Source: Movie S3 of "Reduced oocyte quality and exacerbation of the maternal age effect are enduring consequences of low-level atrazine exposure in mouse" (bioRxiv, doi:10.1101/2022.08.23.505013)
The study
The authors give female C57BL/6J mice the herbicide atrazine in drinking water, during development (through the mother, from embryonic day 0.5 to weaning) or as adults, and test whether it affects oocyte quality and chromosome behaviour in meiosis.

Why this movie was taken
It is one of three example movies from live imaging of meiosis I, done on oocytes from unexposed controls and from females exposed to the high dose (33 mg/L) during development. The legend does not say which group this oocyte came from. Oocytes were matured in culture and imaged between about 9 and 12 h. White is SiR-DNA, which labels chromosomes; the spindle and cell outline are not labelled. Single panel. 18 z-sections 2 µm apart were taken every 6 min; how they were combined for display is not stated. The clock (hh:mm) runs from -00:30 to 00:30, with zero at anaphase I onset as set by the authors. Scale bar 10 µm.

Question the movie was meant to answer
How do the chromosomes of this oocyte behave before and during the first meiotic division?

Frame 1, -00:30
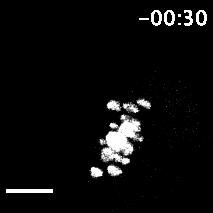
This is a mouse oocyte in late meiosis I, with only its chromosomes visible through SiR-DNA. A normal mouse oocyte carries 20 bivalents, each a pair of homologous chromosomes held together by chiasmata and by cohesin along the arms. Spindle microtubules pull the homologs' kinetochores toward opposite poles, and the balanced tension brings the bivalents to the spindle equator. When the checkpoint is satisfied, APC/C activates separase, which cleaves arm cohesin; homologs then part, and one set normally leaves in the first polar body. The experiment asks whether developmental atrazine exposure disturbs alignment or segregation, though this oocyte's group is unknown.

Thirty minutes before anaphase, most chromosomes have congressed into a roughly plate-like mass, tilted and about 19 µm long counting its outlying bodies. The spindle therefore probably runs across it. Alignment looks loose: small knobs project from both faces, three separate bodies lie at one end and two at the other. The knobs could be bivalent ends pulled poleward. The outlying bodies may be bivalents at the plate's rim, incompletely aligned bivalents or, less likely, unpaired homologs. Without kinetochore or spindle labels, and with the central chromosomes merged by saturation or overlap, I can't count them or tell these apart.

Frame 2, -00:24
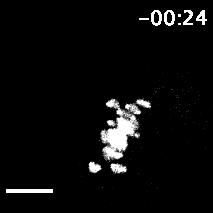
The oocyte is still in metaphase I. The bivalents are jostling around the equator as their kinetochore microtubules grow and shrink, and the chromosomes have not split into two sets. The array shortens only slightly, by about 0.5 µm: the central mass and the lower pair of outlying bodies shift by up to 1 µm toward the upper trio, which holds its place, so the trio's middle body comes close to the mass. The pair moves with the mass and is not drawn into it. Some knobs on the far face have drawn in.

Several outliers, including the top one and one of the lower pair, are elongated to about 3 µm roughly across the plate. That favours bivalents stretched between the poles and weakens the unpaired-homolog reading for these bodies, though it doesn't exclude it.

Alignment isn't complete. The two lower bodies now lie farther apart across the plate, about 5 µm versus 4 µm. They could be two bivalents drifting toward opposite poles or, less likely, homologs that have separated early. Spindle rotation could also change these projected distances.

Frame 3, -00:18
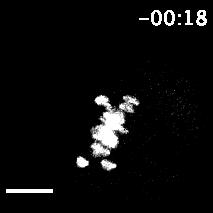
The oocyte remains in metaphase I, and the main change is that the whole chromosome set travels together. The central mass and most outliers shift about 2-3 µm in the same direction with almost no change in tilt or length. The spindle probably carries them as a unit; in mouse oocytes, actin moves it toward the cortex (PMC8077531). A faint background haze beside the chromosomes, probably cytoplasm, shifts less than they do, which leans against drift of the whole oocyte, though the haze is too weak to settle it.

Within the set, bivalents make small adjustments. The separate body on one face now touches the plate, and the knob opposite is joined to it by a tapering extension, as expected if both are ends of bivalents under poleward pull. Two upper outliers now lie side by side, while the third is linked to the plate by a thin strand, either a stretched arm or an overlapping chromosome.

The lower pair stays 5-6 µm apart, unincorporated. Mouse oocytes are known to enter anaphase with a few misaligned chromosomes (PMC3898714), so these are worth following.

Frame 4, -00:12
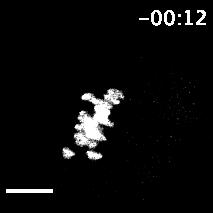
The homologs still haven't separated, but the set moves again, about 3.5 µm in 6 min. Outliers on both ends shift nearly as far as the mass, roughly along the inferred spindle axis. Mouse oocyte spindles are known to migrate lengthwise toward the cortex, so this fits spindle transport. The faint haze beside the chromosomes barely moves over the same interval, so movement through the cytoplasm now looks likelier than drift of the whole oocyte, provided the haze is cytoplasm.

Within the moving set, bivalents may be lining up under tension: the plate's faces become more serrated, with at least three knobs on one and two pointed projections on the other. The thin strand to one upper outlier is now a thicker extension along that axis, favouring a bivalent stretched poleward from the plate. The other two upper outliers have merged into a cluster touching the plate, though overlap could look the same.

The lower pair keeps its 5-6 µm spacing. That steadiness weakens the idea that they are still moving toward opposite poles, but they remain outside the main mass, so alignment still looks incomplete 12 min before anaphase.

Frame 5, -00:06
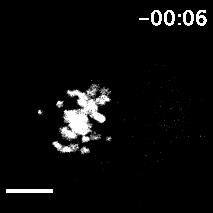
The chromosome set loosens abruptly, 6 min before the authors' anaphase onset. Small bodies about 1-1.5 µm across now lie well beyond both faces of the plate, two on one side and one on the other, the farthest roughly 9 µm from the plate's centre along the inferred spindle axis. Each covers less than half the area of the earlier bivalent-sized outliers, as a single homolog would. A few bivalents have therefore probably lost arm cohesion and released homologs, either at the very start of anaphase or prematurely. Free chromatids, fragments, or chromosomes mostly outside the displayed sections are also possible. Their origin can't be traced across a 6 min gap.

Elsewhere, a rod now projects about 2-3 µm poleward and a lower lobe is nearly detached, but a compact mass remains, so wholesale segregation hasn't begun. The gap between the lower pair is now largely filled by a curved chain, with one small body beside it. The ends of this group still lie about 6 µm apart, close to where the pair would be, so the filling may be homologs stretching out of one or both bivalents, though overlap could join them. The set also shifts another 3 µm or so.

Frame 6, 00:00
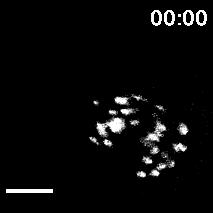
The oocyte has entered anaphase I: within the last 6 min the chromosomes have parted into two sets, with centres roughly 11 µm apart and a nearly clear gap between them, along the inferred spindle axis. Separase has probably cleaved arm cohesin, letting shortening kinetochore fibres and spindle elongation draw homologs apart. The small bodies seen beyond the plate at -00:06 were probably the first homologs to part as anaphase began.

Neither set is compact. One has a large mass, several separate bodies and a small outlier on its poleward side; the other is a loose arc with two bodies about 5 µm ahead of it. Thin tails extend into the gap, probably trailing arms, and a frayed strand at the upper edge may mark a late-separating pair. About nine and twelve bodies are resolvable, too few and too overlapped to judge ploidy.

The sets' midpoint also lies roughly 12 µm back against the earlier drift. The faint haze moves the same way, toward the edge of the imaged field, so the whole oocyte probably shifted.

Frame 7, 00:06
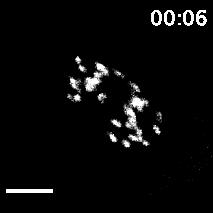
The oocyte is still in anaphase I, but its two sets move only a little farther apart, from about 11 to 12.5 µm between centres, and the space between them hasn't cleared. In the authors' example of normal segregation, the sets are already about 18 µm apart at this time, with a broad empty gap. Poleward movement is therefore slow here, perhaps because some homologs are still linked or wrongly attached, although tilt out of the image plane could hide some separation.

The chromosomes within each set don't travel as a tight front. Several lead by roughly 4-5 µm, while others trail toward the gap. Two slender bodies along the same edge, one from each set, remain about 4.5 µm apart, hardly changed from 5 µm before. They are probably late-separating homologs. The strand seen there is now a separate body with no visible bridge, but the two haven't moved apart with the rest, so the pair isn't clearly resolving.

The division axis also turns by about 12°, and both sets move about 9 µm together, from spindle rotation, oocyte movement or both. Without a cell outline, polar body formation can't be judged.

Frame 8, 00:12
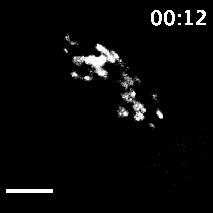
The oocyte is still in anaphase, but the two sets have stopped parting: their centres remain about 12 µm apart while both shift roughly 4 µm the same way. Mouse oocyte chromosomes normally move poleward throughout an anaphase of about 25 min (PMC6168559), and the authors' normally segregating example has reached about 23 µm by now. Segregation is probably stalling; tilt would have to approach 60° to hide a normal distance.

One set is drawing together, its previously separate bodies now joined in a branched mass, perhaps as kinetochore fibres gather chromosomes near a pole. Three small, dim bodies lie about 7-8 µm ahead of its centre, so the gathering is incomplete. The other set breaks into dimmer, speckled clusters, and some of its separate bodies can't be matched. That is more likely chromosomes merging or leaving the imaged sections than real loss, so unequal brightness doesn't show unequal segregation.

Along the same edge as the late-separating pair, a faint, broken trail from the first set reaches within about 1-2 µm of the second. A trailing arm or thin chromatin bridge may persist there, although overlap or weak out-of-focus signal could mimic one.

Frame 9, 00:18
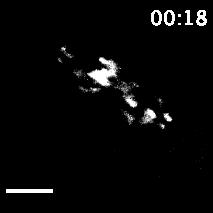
The oocyte is still in a disorderly anaphase: its two sets are stretching along the division axis, not gathering into compact groups. At each end, three small bodies keep leading, and the two trios move about 1 µm farther apart, to roughly 25 µm. The main masses stay about 11-12 µm apart, so the spindle may still be lengthening slightly while many chromosomes fail to follow. The matching trios could be homologs of the same three bivalents that parted early, though their identity is a guess.

Chromosomes of the second set also spread apart. Its leading cluster advances about 2.5 µm, but the dim one nearest the gap hardly keeps pace and now nearly touches the first set's large mass through faint haze. It probably contains lagging chromosomes, although overlap or tilt could mimic contact.

The faint trail along the other edge has all but vanished, so the persistent bridge I suggested there is less likely.

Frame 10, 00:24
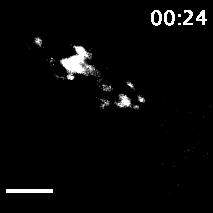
The oocyte appears to have reached late anaphase. The dim lagging cluster between the two sets now trails from the first set's main mass, about 2 µm closer to it once their shared movement is removed. I had assigned this cluster to the second set, but it was probably late chromosomes being drawn toward the opposite pole. A gap of about 2 µm, crossed only by faint specks, now separates it from its former neighbour, so a chromatin bridge isn't evident.

The spindle has probably stopped lengthening: the main masses keep their spacing, and the span between the leading bodies shrinks by about 1 µm, reversing the slight stretching at 00:18. One separate body draws in beside the first set, and two of the second set's leaders lie closer to their cluster, but several chromosomes remain scattered.

Of the first set's leading trio, only one body is clear. Merging or movement out of the imaged sections is likelier than loss. Both sets also travel about 6 µm together, so oocyte movement probably continues.

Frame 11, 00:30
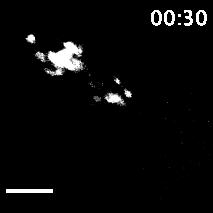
The oocyte ends the movie in late anaphase with homologs broadly divided but not gathered into two tight groups. The main masses lie about 14 µm apart, barely more than before, while the span between leading bodies shrinks by another 1 µm or so. The leaders and the rest of each set are therefore slowly closing up. The authors' normally segregating example ends very differently at this time, with two narrow bands about 30 µm apart, so segregation here is probably impaired as well as untidy.

The first set takes in its trailing cluster, now brighter and continuous with the main mass, which supports late chromosomes reaching that pole. Only one of its leading bodies remains in view, larger and brighter, probably because leaders have merged; the two bodies nearer the mass are its earlier flanking chromosomes, now brighter.

Meanwhile, the second set's two dim rear bodies fade, one to specks. Opposite brightness changes at the two ends suggest spindle tilt or focus shift. The first set looks far larger, which could reflect unequal segregation, but depth and saturation prevent a count, and one set also dims in the normal example. No continuous bridge crosses the gap. Segregation looks asynchronous and scattered; aneuploidy, polar body formation and any atrazine effect remain undetermined.

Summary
In meiosis I, bivalents align under opposing kinetochore pulls until separase cleaves arm cohesin; homologs then move to opposite poles. SiR-DNA shows this oocyte's chromosomes, but not its spindle, cohesin or cortex.

From -00:30 to -00:12, the bivalents hold a loose, tilted plate, with knobs and tapered ends projecting poleward and two bodies staying outside one end. The whole set travels roughly along the inferred spindle axis, probably by spindle migration. At -00:06 the plate loosens and small, homolog-sized bodies appear beyond both faces, probably as anaphase starts.

By 00:00 the homologs have parted into two scattered sets about 11 µm apart. Separation then nearly stalls, at about 12-13 µm from 00:06 to 00:24 and 14 µm at 00:30. In the authors' example of normal segregation it rises from 7 µm at 00:00 to 18 µm at 00:06 and 30 µm at 00:30. Small bodies lead at both ends here, spanning about 25 µm at 00:18, while a dim cluster lags between the sets. That cluster appears to join the first set by 00:24-00:30, when the leaders are closing up. The sets remain scattered, with no continuous bridge visible.

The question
The movie answers this partly. The chromosomes enter anaphase from an imperfectly aligned plate (-00:30 to -00:06), then separate into two sets between -00:06 and 00:00. Segregation is asynchronous and probably impaired: some chromosomes lead, others lag (00:00 to 00:18), the sets hardly part after 00:06, and the probable laggards are drawn into one set by 00:30. Wholesale division is clear. Lagging is well supported, also by contrast with the normal example, whose sets leave a wide empty gap; misalignment is likely but not proven, because depth, overlap and saturation blur individual chromosomes. The movie doesn't show whether the products are euploid, whether any homologs separated early, or whether a polar body formed. As one oocyte of unknown group, it says nothing about atrazine's effect; lagging also occurs in untreated mouse oocytes, in one preprint far more often in juveniles than young adults (PMC13192740).

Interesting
1. The two sets show about nine and twelve bodies at 00:00, yet one looks far larger at 00:30, after gaining the lagging cluster. This could be unequal segregation, or tilt and focus; one set also dims in the normal example. Confidence in unequal segregation is low. Full z-stacks, then kinetochore counts in the egg and polar body, would test it.

2. A few small bodies lead at each end, three on each side at 00:12 and 00:18, while the main masses stay only about 12 µm apart. Some chromosomes therefore get well ahead while most lag. The rest may be held by unresolved arm cohesion or by kinetochores attached to both poles, or steep tilt may shorten the view. The stall in projection is clear; its cause is a guess. Imaging kinetochores, tubulin and a cohesin or separase reporter in full depth would distinguish these.

3. The chromosome set travels about 9 µm one way before anaphase while a faint background haze stays nearly still, lies about 12 µm back the other way by 00:00, when the haze shifts too, then moves off again. The first movement is probably spindle migration and the jump probably the whole oocyte moving, if the haze is cytoplasm. The displacements are clear, their causes unproven. Brightfield with tubulin and actin labels would separate these, and blocking actin would test spindle transport.

